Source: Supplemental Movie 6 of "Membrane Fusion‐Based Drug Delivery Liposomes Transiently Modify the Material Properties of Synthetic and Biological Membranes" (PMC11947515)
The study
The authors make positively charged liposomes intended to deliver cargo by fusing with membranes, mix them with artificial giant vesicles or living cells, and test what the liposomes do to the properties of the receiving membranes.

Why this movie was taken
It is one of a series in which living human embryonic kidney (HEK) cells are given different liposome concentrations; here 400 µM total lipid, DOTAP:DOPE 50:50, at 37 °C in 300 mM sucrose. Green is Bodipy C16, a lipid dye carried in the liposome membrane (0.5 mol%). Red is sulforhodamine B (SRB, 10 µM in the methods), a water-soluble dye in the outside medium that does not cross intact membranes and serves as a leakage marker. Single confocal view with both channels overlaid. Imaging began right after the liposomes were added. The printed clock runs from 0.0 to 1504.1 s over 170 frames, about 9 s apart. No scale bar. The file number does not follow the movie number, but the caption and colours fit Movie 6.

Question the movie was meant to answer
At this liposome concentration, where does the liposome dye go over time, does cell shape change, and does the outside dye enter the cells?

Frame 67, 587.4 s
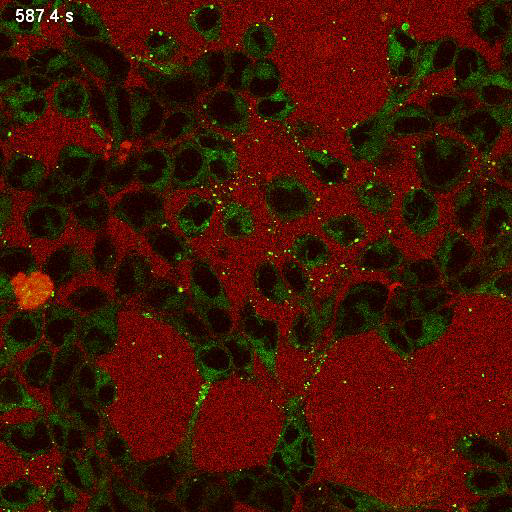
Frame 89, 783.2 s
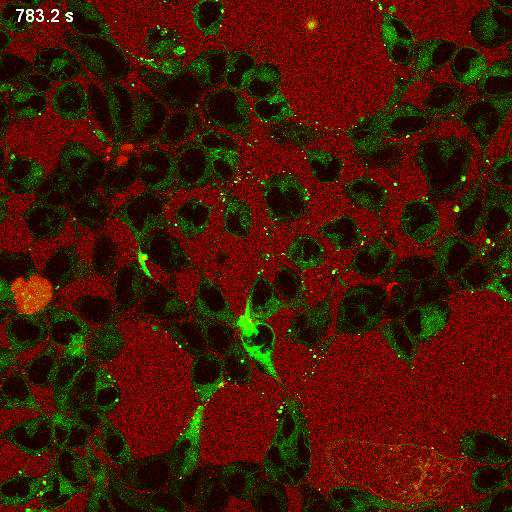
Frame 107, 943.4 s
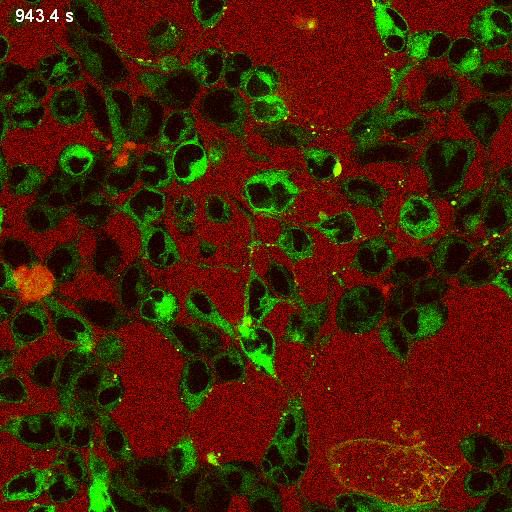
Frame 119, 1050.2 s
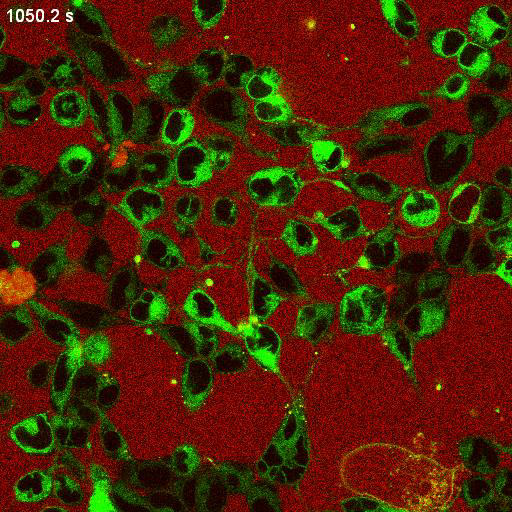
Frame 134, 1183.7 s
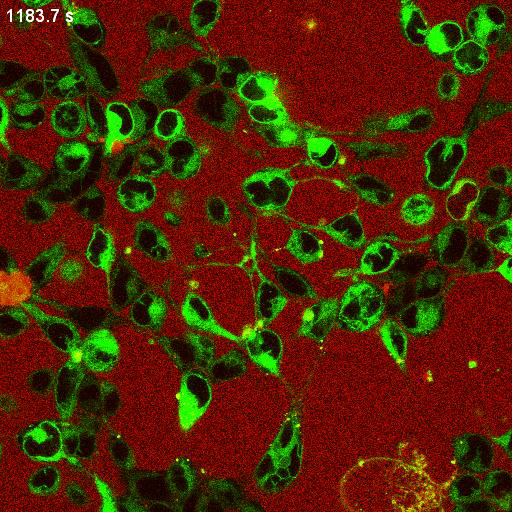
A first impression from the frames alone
Delivery switches after about 700 s from slow labelling to abrupt, cell-by-cell loading. Frames: for about 11 min Bodipy C16 rises gradually in most cells. Individual cells then brighten strongly within about a minute at scattered times, often from one side. Clearest cases are 694-748 s and 1095-1121 s, where a deposit is seen on the cell first. Known: exchange of a lipid dye should give a graded rise, whereas merger with a large aggregate could give a step. Inference: delivery may be limited by landing of a large cluster or by a local fusion threshold, not by average liposome concentration.

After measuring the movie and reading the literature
Single cells load liposome dye in late bursts
In one movie, after about twelve minutes of slow staining, 33 places in the cell layer suddenly filled with liposome dye at scattered times, 19 of them within a minute; a landing clump of liposomes can be seen doing this in a few cells, but is not shown to be the usual cause.

The burst-like loading is real in this movie; its usual cause is not established. The test that a clump-landing explanation needs came out weak.

For twelve minutes the layer becomes slowly greener, with dye around the nuclei. Then single cells flare. Of 46 candidate sites, 33 fitted a step; all midpoints fall between 712 and 1469 s, and 19 of 33 rose within a minute. The same steps pasted into early frames would have passed the threshold, 33 of 33. The field median hardly moves and frame differences are smooth, so this is not focus or gain. About two fifths of the steps are slower, and rounding or motion may contribute there.

The clearest case can be watched: haze over a cell at frame 79, a bright clump at 80, signal round the cell edge within a few frames, and bright inner membranes by 85-87. Another clump lands at frame 119 and its cell is loaded by 121. A brief yellow haze, as from a deposit just out of plane, marks 6 of 33 onsets against 29 of 684 time-matched controls.

But an actual clump is near only 9 of 33 onsets against 121 of 684 controls, and strictly beforehand near 3 of 33 against 104 of 684. Clump arrivals are followed by brightening in 15 of 33 cases against 101 of 330 random places. Neither comparison is significant, and arrivals peak after the steps do. Clumps can also stay attached without clear loading. So deposits probably account for a minority; for the rest, a local threshold for bound liposomes, or landings outside the single plane, remain open. Fusion is untested, because the dye is a fatty acid that can transfer without it.

There is no clean repeat: at 100 µM the two fits were a refocus, and at 500 µM the field is already labelled and crowded.

The authors report fast, uneven delivery and plot one cell's cargo step; Figures 6 and 7 do not show these steps. Supplementary images could not be viewed. The nearest earlier work describes repeated contact and spreading over minutes. What is left is the late set of cell-sized steps, a new case of a known kind.

One side result, outside the 33: a cell near (471,221) loaded at frames 107-110, and its nucleus then filled with outside dye, red rising from 34 to 97 against about 109 outside, although the caption says none became permeable.

Stacks through the cell height with encapsulated cargo, comparing filtered and pre-clumped liposomes, would decide it.

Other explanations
(1) A local or cell-state threshold, at which small liposomes already bound unload, explains most steps: about 45%. For: 24/33 lack a visible clump, steps precede the peak of clump arrivals, S5 has similar yellow area without clean steps. Against: direct landings and the haze excess. Not testable here. (2) Clump landing explains most steps: about 25% (see above); some clumps stay attached without clear loading, e.g. near (325,235), frames 103-125, and at (325,144) the strongest brightening was opposite the clump. (3) Cell rounding, contraction or motion through the plane explains most: about 20%; cells do round up and 14/33 rises are slow, but the 27-50 s, several-fold, one-sided rises do not fit. (4) General leak first, dye entry after: about 5%; of the 33, dark-level SRB rose by more than 15 within 8 frames at 1 (285,134: 30 to 46), which may be motion. (5) Other or instrument causes: about 5%; focus and gain excluded, and the same detector flagged the true S5 refocus.

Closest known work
Nearest: PMC6268766 (opened by passages): DOPE/DOTAP fusogenic vesicles settle on cardiac fibroblasts as dots, label the membrane after contact, 'repeated several times' over 8 min, then Golgi and ER fill. Same: discrete contact then spread to inner membranes. Different: starts within seconds, builds up in repeated small events. Left as new: a late set of cell-sized steps (33 sites, one movie) after slow labelling. PMC11947515 (opened): same system; one-cell cargo step and heterogeneity. PMC7139958 (opened by passages): best nucleic-acid transfer with the smallest complexes, which speaks against large clumps as better carriers. PMC6669649 (opened by passages): end-point fusion versus salt and osmolality; no single-cell kinetics in the passages read. PMC12312148, PMC8288177 (opened by passages): lipid phases, protein corona. PMC5855568: keyword search only, no match.

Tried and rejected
Clump contact as the usual trigger: not significant with time-matched controls (9/33 v 121/684), none before onset (3/33 v 104/684), weak in the converse test (15/33 v 101/330). Clump growth as the explanation of the late onset: arrivals peak after the steps. Repeat at 100 uM: the 2 fits are a refocus. Focus, gain or splice: excluded. Missing early steps as lost sensitivity: excluded at threshold level, 33/33 recovered. Late red rises at fixed positions such as (249,327) 27 to 79 and (168,308) 27 to 66 may be cells moving out of the disc; permeability there is undecided.

